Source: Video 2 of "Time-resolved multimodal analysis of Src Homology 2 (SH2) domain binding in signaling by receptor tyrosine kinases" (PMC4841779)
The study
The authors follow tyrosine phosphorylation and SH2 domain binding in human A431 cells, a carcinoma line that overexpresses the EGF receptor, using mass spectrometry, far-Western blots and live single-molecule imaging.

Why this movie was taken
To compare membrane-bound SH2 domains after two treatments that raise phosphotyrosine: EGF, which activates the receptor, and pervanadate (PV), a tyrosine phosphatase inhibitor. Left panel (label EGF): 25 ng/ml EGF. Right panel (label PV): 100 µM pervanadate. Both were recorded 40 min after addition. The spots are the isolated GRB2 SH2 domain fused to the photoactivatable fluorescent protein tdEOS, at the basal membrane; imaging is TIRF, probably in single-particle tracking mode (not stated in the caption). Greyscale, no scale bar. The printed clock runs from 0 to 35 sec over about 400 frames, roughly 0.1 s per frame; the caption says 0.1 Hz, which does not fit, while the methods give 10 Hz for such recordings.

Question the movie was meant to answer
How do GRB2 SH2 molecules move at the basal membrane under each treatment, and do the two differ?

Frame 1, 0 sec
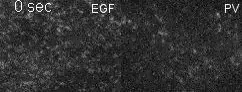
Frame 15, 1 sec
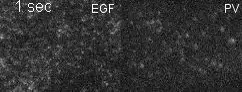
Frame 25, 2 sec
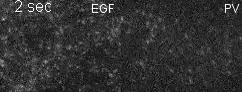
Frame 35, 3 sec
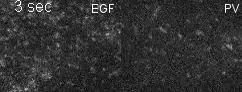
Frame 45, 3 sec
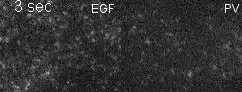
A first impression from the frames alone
EGF docking sites stay in place while most pervanadate sites are lost or spread within tenths of a second. Frames: in every interval about half or more of the EGF pattern is still in place half a second later, against under a tenth to about a quarter under pervanadate. The pervanadate pattern also broadens as it fades (measurements in the notes). Both treatments raise phosphotyrosine, so the amount of phosphotyrosine alone may not set SH2 mobility. Inference: EGF may gather its partners into trapped receptor clusters or clathrin-coated pits, while pervanadate leaves phosphosites on dispersed, mobile proteins. Alternatives: a standing background in the EGF cell, different activation density or illumination, or ordinary cell-to-cell variation, since there is one cell per treatment.

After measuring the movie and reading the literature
Adaptor domain held by EGF, roaming under pervanadate
In the one EGF-treated cell of this movie the fluorescent GRB2 SH2 domain keeps to fixed membrane spots for about a second or more, while in the one pervanadate-treated cell it wanders and fades within tenths of a second, which is the result the authors made the movie to show.

The decisive tests of cause, a binding-dead SH2, co-imaged EGFR and clathrin, and matched illumination, cannot be made from these files. What follows is one EGF cell against one pervanadate cell.

GRB2 reaches the membrane by binding phosphotyrosines, mainly on the EGF receptor. The first reader said its SH2 domain stays in place after EGF but is lost or spreads within tenths of a second after pervanadate. The pixels agree. With background removed, EGF keeps 72% of its one-frame correlation at five frames and pervanadate 30%, in 3 of 3 time thirds and, similarly, 4 of 4 quadrants. The pervanadate pattern also widens, 2.8 to 3.4 pixels, against 2.05 to 2.2 for EGF. Mean square displacement rises from 2.1 to 7.0 square pixels under pervanadate and from 0.8 to 1.2 under EGF. Planted spots show that this displacement reports movement whatever the lifetime, and that the correlation can recognise moving spots in the EGF panel.

Some measurements limit this. The correlation ratio alone also falls if still spots are short-lived. Tracking in the crowded EGF panel is poor. Part of the EGF pattern stands for the whole recording, and the rest spreads slowly.

This is the authors' own result. The legend states it, and Figure 7 plots it, from two cells, beside diffuse and spotted cells. Figure 6 shows that pervanadate gives more phosphotyrosine, with EGFR still the main GRB2 target, so amount alone does not set mobility, as the authors also argue. The reader's 'dispersed, mobile proteins' is better put as mostly the same receptor, unclustered. Clustering as cause is likely but inferred. Clathrin is untested: one study found Grb2 exchange slower in clathrin-rich clusters, but another found that pervanadate, at ten times this dose, also brings EGFR to clathrin.

A small remainder is whether SH2 also leaves sooner under pervanadate. The integrated correlation suggests so, and I found no pervanadate off-rate in the paper. Against it, tracks of 3 and 5 frames were no rarer under pervanadate, mixed speeds mimic much of the fall, and bleaching is unknown.

Verdict: a real difference between two cells, correctly seen, already published as the purpose of the movie.

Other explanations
1. Standing background in the EGF cell: real in part (raw correlation 0.45 at lag 50), but 0.72 v 0.30 remains once it is removed. As the whole cause about 3%.
2. Density or detection artefact: spot counts similar (6.7 v 9.4 per frame), and planted moving spots are recognised by correlation in EGF noise. But tracking in EGF is weak, and true density is not matched. About 5%.
3. More bleaching in the PV cell: could explain loss (still spots of 4-frame life give 0.31) but not the MSD or widening. Laser power per cell not found. As main cause about 3%, as contributor to the loss about 35%.
4. Cell-to-cell variation: 1 v 1 cell here; the paper's MSD pools two cells and it says D varies little. About 4%.
5. Other, more mobile targets under PV: extra lower far-Western bands under PV, though EGFR dominates. Main cause about 10%; may add to the main explanation.

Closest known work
PMC4841779 (opened): the source; same movie, same contrast, same conclusion. Nothing in the main claim is left as new.
PMC4648588 (opened, passages): tracks EGFR with a PTB reporter. Same: phosphorylated EGFR collects in immobile, clathrin-linked states. Differs: pervanadate (1 mM) did this too.
PMC3962377 (opened, passages): full-length Grb2 in HeLa on patterned EGFR; exchange is slower in clathrin-rich clusters than outside, with ongoing exchange (40 regions, 10 cells). Same idea that clusters retain Grb2; no pervanadate found by the word search and no free membrane.
Oh et al. 2012 (not opened; as described in the source): clustering slows apparent SH2 off-rate by rebinding.

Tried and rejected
Drift, repeated frames, global intensity change, standing background, spot count and chance linking do not explain the contrast. Loss without movement is rejected for PV: planted still spots, short- or long-lived, keep MSD near 1.5-2.2 against 2.2 to 6.8 px2 in the data. Separating dwell from diffusion was tried and failed. Validating EGF tracking with spots of ordinary brightness failed (which also stopped with an error before its PV controls; these were run); brighter spots gave 47-58 tracks. No absolute D: no scale bar.

